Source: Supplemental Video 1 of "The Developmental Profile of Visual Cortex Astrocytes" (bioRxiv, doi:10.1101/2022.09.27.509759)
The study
The authors examine the electrical properties, shape, gap-junction coupling and spontaneous calcium activity of astrocytes in layer 5 of visual cortex, in acute brain slices from C57BL/6J mice aged postnatal day 3 to 30.

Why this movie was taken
It is a sample from the dye-filling experiments. Slices were pre-incubated in the red astrocyte dye SR101 to find astrocytes; one was then patched in whole-cell mode with a glass pipette containing the green fluorescent dye Alexa Fluor 488. Two-photon images were taken every 2 min during about 30 min of filling; the file has 15 frames. It is a single panel, apparently one channel in false colour, from dark blue (dim) through red and yellow to white (brightest), presumably reporting Alexa 488. The age of the animal is not given. No clock, scale bar or labels are printed, so the exact time of the first frame and the identity of each bright spot are not marked.

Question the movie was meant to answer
How does the dye signal in the field change over time while one astrocyte is being filled, and where?

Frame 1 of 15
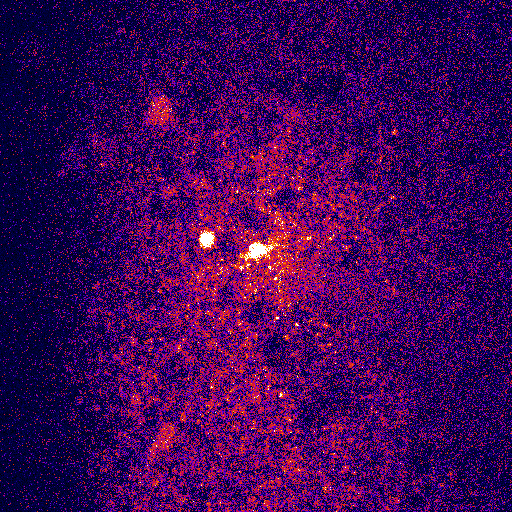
The system is a layer 5 astrocyte embedded in cortical neuropil. From its soma, a few main branches divide into very fine leaflets that wrap synapses and vessels, where they take up glutamate and buffer potassium. In other work, astrocytes join neighbours through connexin 43 and 30 gap junctions, a coupling that builds up over the first postnatal weeks. Whole-cell patching opens one cytoplasm to the pipette, so Alexa 488, a small membrane-impermeant dye, can diffuse from soma into branches and leaflets, and perhaps slowly through gap junctions. The movie therefore probes how far that cytoplasm reaches, and whether dye leaves it.

Dye is already in the tissue. One very bright cell body near the centre has short, ragged extensions, as expected if dye has entered proximal branches; this is probably the patched astrocyte. The speckled haze around it runs across much of the field, many soma widths away, farther than one astrocyte's arbor should reach, so most of it is probably dye spilled from the pipette into the extracellular space, with only the specks hugging the soma likely to be filled processes. The neighbouring saturated body is smooth, round and without visible processes, so it could be another cell, the pipette tip or a bead of spilled dye. Two much fainter soma-sized patches lie farther off; this early, SR101 bleed-through, autofluorescence or uptake of spilled dye explains them at least as well as coupling. Dark rounded gaps in the neuropil are probably unlabelled neuronal somata, which exclude the dye.

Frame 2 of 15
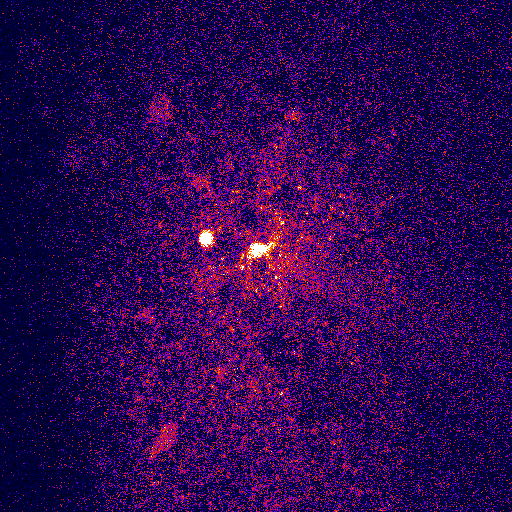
The neuropil around the astrocyte is losing diffuse signal, while the cell itself keeps most of its dye. The likely reason is clearance: pipettes are usually advanced under positive pressure, so Alexa 488 spills into the extracellular space and then diffuses away once the membrane is sealed. The haze fades broadly, by roughly a quarter within one interval. The central soma stays bright, although its brightest area shrinks somewhat, and a curved branch leaving it stands out more continuously, consistent with dye held inside that process. A small focus shift could also sharpen the branch.

The smooth round body is nearly unchanged and still shows no processes. The two distant soma-sized patches do not behave alike: the one at the upper left loses about a third of its signal, while the one at the lower left stays distinct as the haze around it falls. Fading together with the haze would suit a body holding spilled dye, or one leaving the focal plane. A few smaller faint patches are now discernible, including one above the astrocyte. They could be weakly coupled cells, but lower background or a slight focus change could equally have revealed them, so coupling remains unproven.

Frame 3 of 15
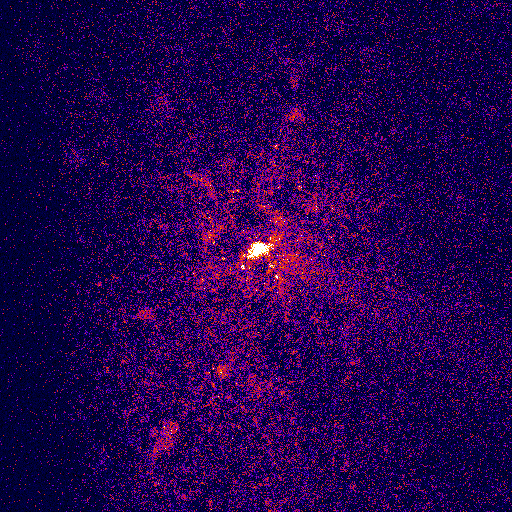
The smooth round body beside the astrocyte disappears completely within one interval, while the central astrocyte remains in place. An intact dye-filled cell would not normally empty that fast without a trace, so that body was more likely a loose dye-laden fragment or a damaged, rounded cell that burst or drifted away. It was probably not the patched cell or the pipette tip, which weakens two options in my first note. A focus shift could contribute, since the distant patch above and to its left also fades sharply.

The patched astrocyte is not yet gaining dye. Its brightest somatic area shrinks slightly again, bright specks around the soma thin out and the curved branch looks less continuous, so pipette access may still be poor, though loss of the overlying haze contributes. Several small soma-sized patches, above and below the astrocyte, hold or gain contrast as the haze falls, and a faint body appears farther out beyond the one above. The small patch up and to the left, already faintly present, looks more elongated but no brighter. Slow dye passage through gap junctions could produce this, but with some patches rising while others fall, clearing haze and a changed optical plane explain it equally well.

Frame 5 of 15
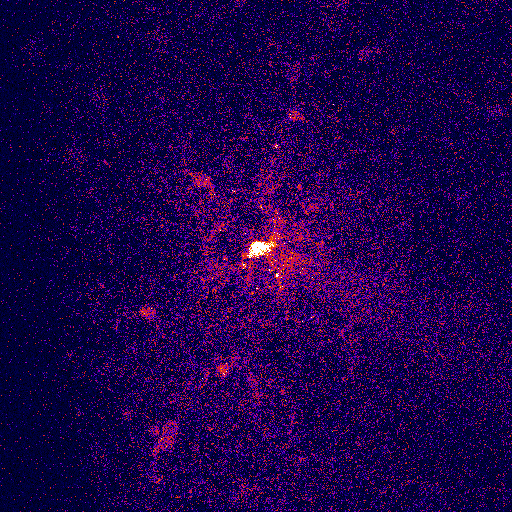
Small, soma-like bodies around the patched astrocyte now hold their signal while the surrounding neuropil keeps losing it, so over these roughly 4 minutes spilled dye is probably still washing out of the extracellular space. The body below and to the left becomes more compact and stands out better, with a thin process leading away from it. The one directly below shows faint process-like extensions, and the streak above and to the left now looks more like a small soma. Fainter patches also emerge farther out.

Branched, cell-like shapes are what coupled astrocytes should show, but they are also what SR101-labelled astrocytes would show through bleed-through as the background falls. The second reading is the easier one here, because the patched cell itself is not yet gaining dye: its soma is still only partly saturated, its bright area stays at its smallest, and its branches remain broken specks. The large patch at the lower left dims slightly.

A smooth wedge of signal running from the soma out to the lower right persists while the rest of the neuropil darkens. It is too broad and too long to be one astrocyte's branches and is probably the dye-filled pipette, out of focus; in another cell recorded for this study the pipette comes in from the same side. Only the specks close to the soma are likely to be filled processes.

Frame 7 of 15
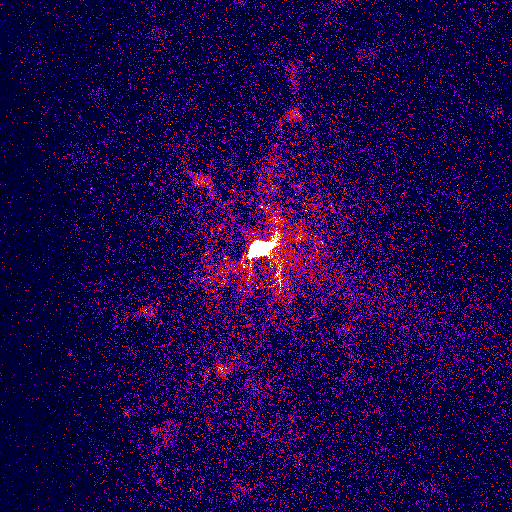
The patched astrocyte is now clearly loading: Alexa 488 is moving from the soma into its branches faster than it is lost. The soma becomes solidly saturated, and in the second half of the roughly 4-minute interval a thick upper branch and two descending ones go from broken specks to nearly continuous processes. Their fixed positions indicate existing branches filling with dye, not growth. The speckled halo also strengthens close to the cell while distant neuropil stays dim, so this new haze is probably dye in fine leaflets rather than spill. The faster loading may reflect better pipette access, which I cannot verify. The descending branches border a dark space, perhaps an unlabelled neuronal soma.

The cells above and to the upper left brighten modestly, and the one above shows a faint process toward the patched astrocyte. The large patch at the lower left fades instead. Selective gains alongside clear loading favour gap-junction transfer somewhat more, but SR101 bleed-through or a small focus change remains possible.

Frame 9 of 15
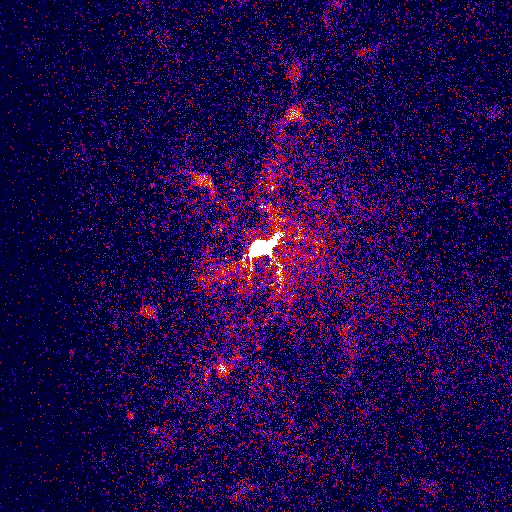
Alexa 488 now probably moves beyond the patched astrocyte into coupled neighbours. Over about 4 minutes, the cell bodies above, to the upper left and directly below brighten stepwise, by roughly 40 to 60 per cent above their surroundings, and the more distant cell at the top becomes more distinct. The cell below also shows a beaded process angled toward the patched astrocyte, and a curved body with a trailing process begins to show to the lower right. Fixed SR101 bleed-through should not climb this way, and falling background no longer explains it, because haze around the patched cell does not fall. The tissue barely moves in this interval and the large lower-left patch does not rise with the others, so a general gain in brightness is unlikely. Gap-junction transfer therefore becomes the leading explanation, although one optical plane cannot prove it.

The patched astrocyte finishes its fast loading first. In the first half of the interval its thick upper branch saturates farther from the soma, its descending branches fill in and a leftward branch emerges from the speckled halo; in the second half these branches level off or dip slightly while the cells above and to the upper left go on gaining. A source that levels off before its neighbours do is what diffusion through a bottleneck predicts. Faint signal approaches the cells above and below, perhaps overlapping fine processes where coupling would occur, but no contact is resolved.

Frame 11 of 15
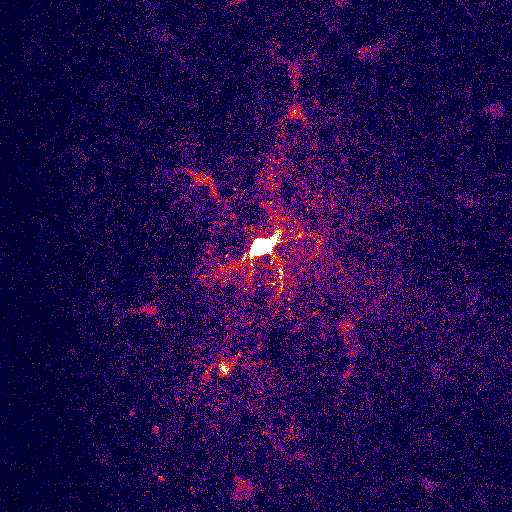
Signal in the neighbours no longer rises together, so dye transfer and a shifting optical plane are probably mixed in this interval. The cell below gains a clearly brighter core, the curved body to the lower right strengthens stepwise with its trailing process, and outlying bodies at the far bottom, far right and upper right also gain. The cells above and to the upper left instead lose about a fifth to a third of their signal above the surroundings, and the one at the lower left also dims. Real loss of dye from cells still joined to a bright source is unlikely, and the whole tissue starts to creep sideways in these frames, so the losses are better explained by those somata leaving focus.

The same shift limits how the gains can be read. The forked processes of the topmost cell and the link to the cell below it sharpen while the topmost soma itself dims, as expected if the plane moves from its body to its branches. The cell to the lower left shows a clearer process pointing away from the patched cell as its own soma fades. Outward diffusion through successive gap junctions would fit the gains in the cell below and the outlying bodies, but relay from cell to cell is not shown.

The patched astrocyte's branches hold into the middle of the interval, then thin slightly, although its soma stays saturated. Loading therefore seems near a plateau, with the drift adding to the thinning.

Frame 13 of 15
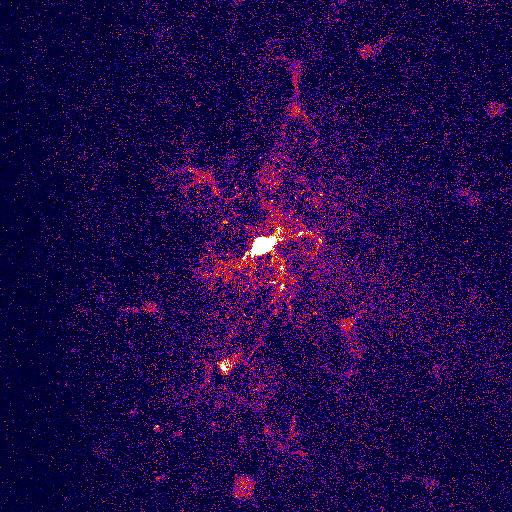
The patched astrocyte is probably near a loading plateau, while a few neighbours still gain signal. Its soma stays saturated and its overall territory does not widen, but its branches change in opposite directions: the one curving to the right fills in stepwise to an almost continuous line, while the left descending branch fades nearly away and the right one breaks up. Cytoplasm joined to one dye-filled soma should not load and empty side by side like this, and the tissue keeps creeping sideways, so a slow shift of the optical plane is the likelier cause.

The neighbours split in the same way. The cell below gains a little more in its core, with its thin process toward the patched astrocyte's lower arbor visible again; the lower-right cell and the bodies at the far bottom, upper right and far right strengthen. The cell above dims and the upper-left one becomes fainter and more diffuse. Continued gap-junction transfer fits the gains, but the drift could equally bring some somata into focus as it takes others out, so further spread between cells remains an inference.

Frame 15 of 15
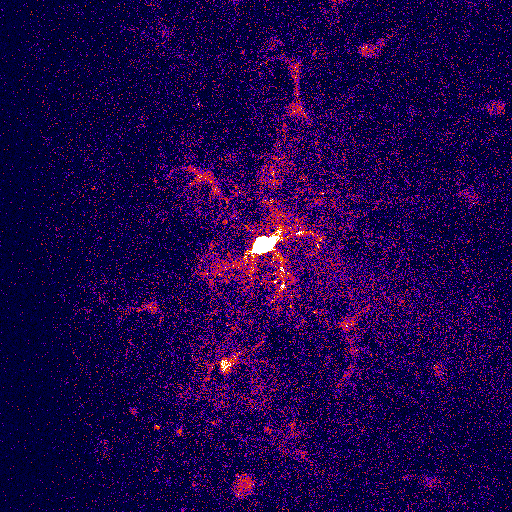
The network now looks close to a steady state: Alexa 488 remains concentrated in the patched astrocyte, and its neighbours no longer change together. The patched soma stays saturated and its territory does not widen. Its right-curving branch thins slightly, while the right descending one persists.

Most neighbours hold their level. The cell below keeps its bright core and its thin process toward the patched astrocyte's lower arbor, the lower-right cell dims slightly, and the upper-left cell regains a compact, elongated shape, so its earlier diffuseness was probably optical. The topmost cell's body and forks become a little clearer. These small changes in both directions are within what a shifting plane can produce, so continued entry of dye is not shown here.

The neighbours' much weaker signal fits gap junctions as the bottleneck. In other work, Alexa dyes pass poorly or not at all through some connexins, including connexin 30, and reach neighbours mainly when the pipette concentration is high [PMC7987795], yet Alexa 594 does fill coupled hippocampal astrocytes within 20 min [PMC4173286]. The round bodies at the far bottom and far right also hold steady. They have gained a good deal since the patched cell loaded, which fixed SR101 bleed-through would not do, but they show no processes and strengthened mainly while the plane was shifting, so whether they are coupled astrocytes stays open.

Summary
An astrocyte takes up Alexa 488 from the patch pipette by diffusion, first into the soma and thick branches, then fine leaflets. Gap junctions can pass dye to neighbours, slowly because each junction is a bottleneck. Counting the first frame as 0 min, the patched soma was already bright, amid broad haze that was probably spilled dye. The haze fell fastest in the first 4 min and went on fading to about 8 min, and a smooth round body beside the soma vanished between 2 and 4 min. Over this time the patched cell did not gain dye; its bright area even shrank slightly. From about 8 to 14 min, and mainly after 10 min, its soma saturated fully and its upper and descending branches became nearly continuous, which I read as existing branches loading, not growth. Cell bodies above, to the upper left and below, faintly visible beforehand, brightened from about 10 to 16 min, with the clearest gains after the patched cell had begun to load, probably as dye crossed gap junctions. After about 16 min the tissue crept slowly sideways, probably with a change of focus: the cells above and to the upper left dimmed, while those below, to the lower right and farther out strengthened until about 24 min. By 28 min little was changing and the neighbours remained much dimmer than the patched soma.

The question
The movie answers this partly. Diffuse signal in the neuropil falls from frame 1 to about frame 5. A smooth wedge to the lower right stays, and is probably the out-of-focus pipette. Signal in the patched cell's soma and proximal branches rises between frames 5 and 8, then levels off. Several separate cell-like bodies, above, to the upper left and below, roughly double above their surroundings or nearly so between frames 5 and 9, while the tissue is still and a large patch at the lower left only fades. Coupling is therefore the leading explanation for those. Later gains and losses among cells coincide with drift and are harder to read. The movie does not prove coupling, because the neighbours were already faintly visible before loading, probably by SR101 bleed-through, and only one plane was imaged. Saturation of the patched soma hides its loading after about frame 7, and no contact between cells is resolved.

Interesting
First, the patched cell was bright for about 10 min before its branches filled, and it then filled within two or three images. A delayed or improved opening between pipette and cell would explain this; in hippocampal astrocytes a similar dye equilibrates across the arbor within about 5 min of whole-cell access [PMC4173286]. Confidence in the timing is high, in the cause low to moderate; the access-resistance record would test it.

Second, visible dye in neighbours does not simply fall with distance: the cell below has a brighter core than the nearer upper-left cell in frames 11 and 15. The two were about equal in frame 9, before most of the drift, so focus is the simpler explanation and unequal junctions the alternative. Confidence is low; z-stacks, repeated with a gap-junction blocker, would test this. Likewise, the topmost body and the cell beneath it, joined by a thin process most distinct from frame 11 on, could be two astrocytes or one elongated cell; bleaching one and watching for recovery from the other would help.

Third, round bodies without visible processes at the far bottom and far right are barely visible at first and strengthen severalfold, mostly after the patched cell loads. They could be coupled cells with unresolved processes, or other cells brought into focus by the drift. I am fairly sure of the rise, but not of their identity; imaging before patching and staining afterwards for astrocyte, oligodendrocyte-lineage and death markers would test this.

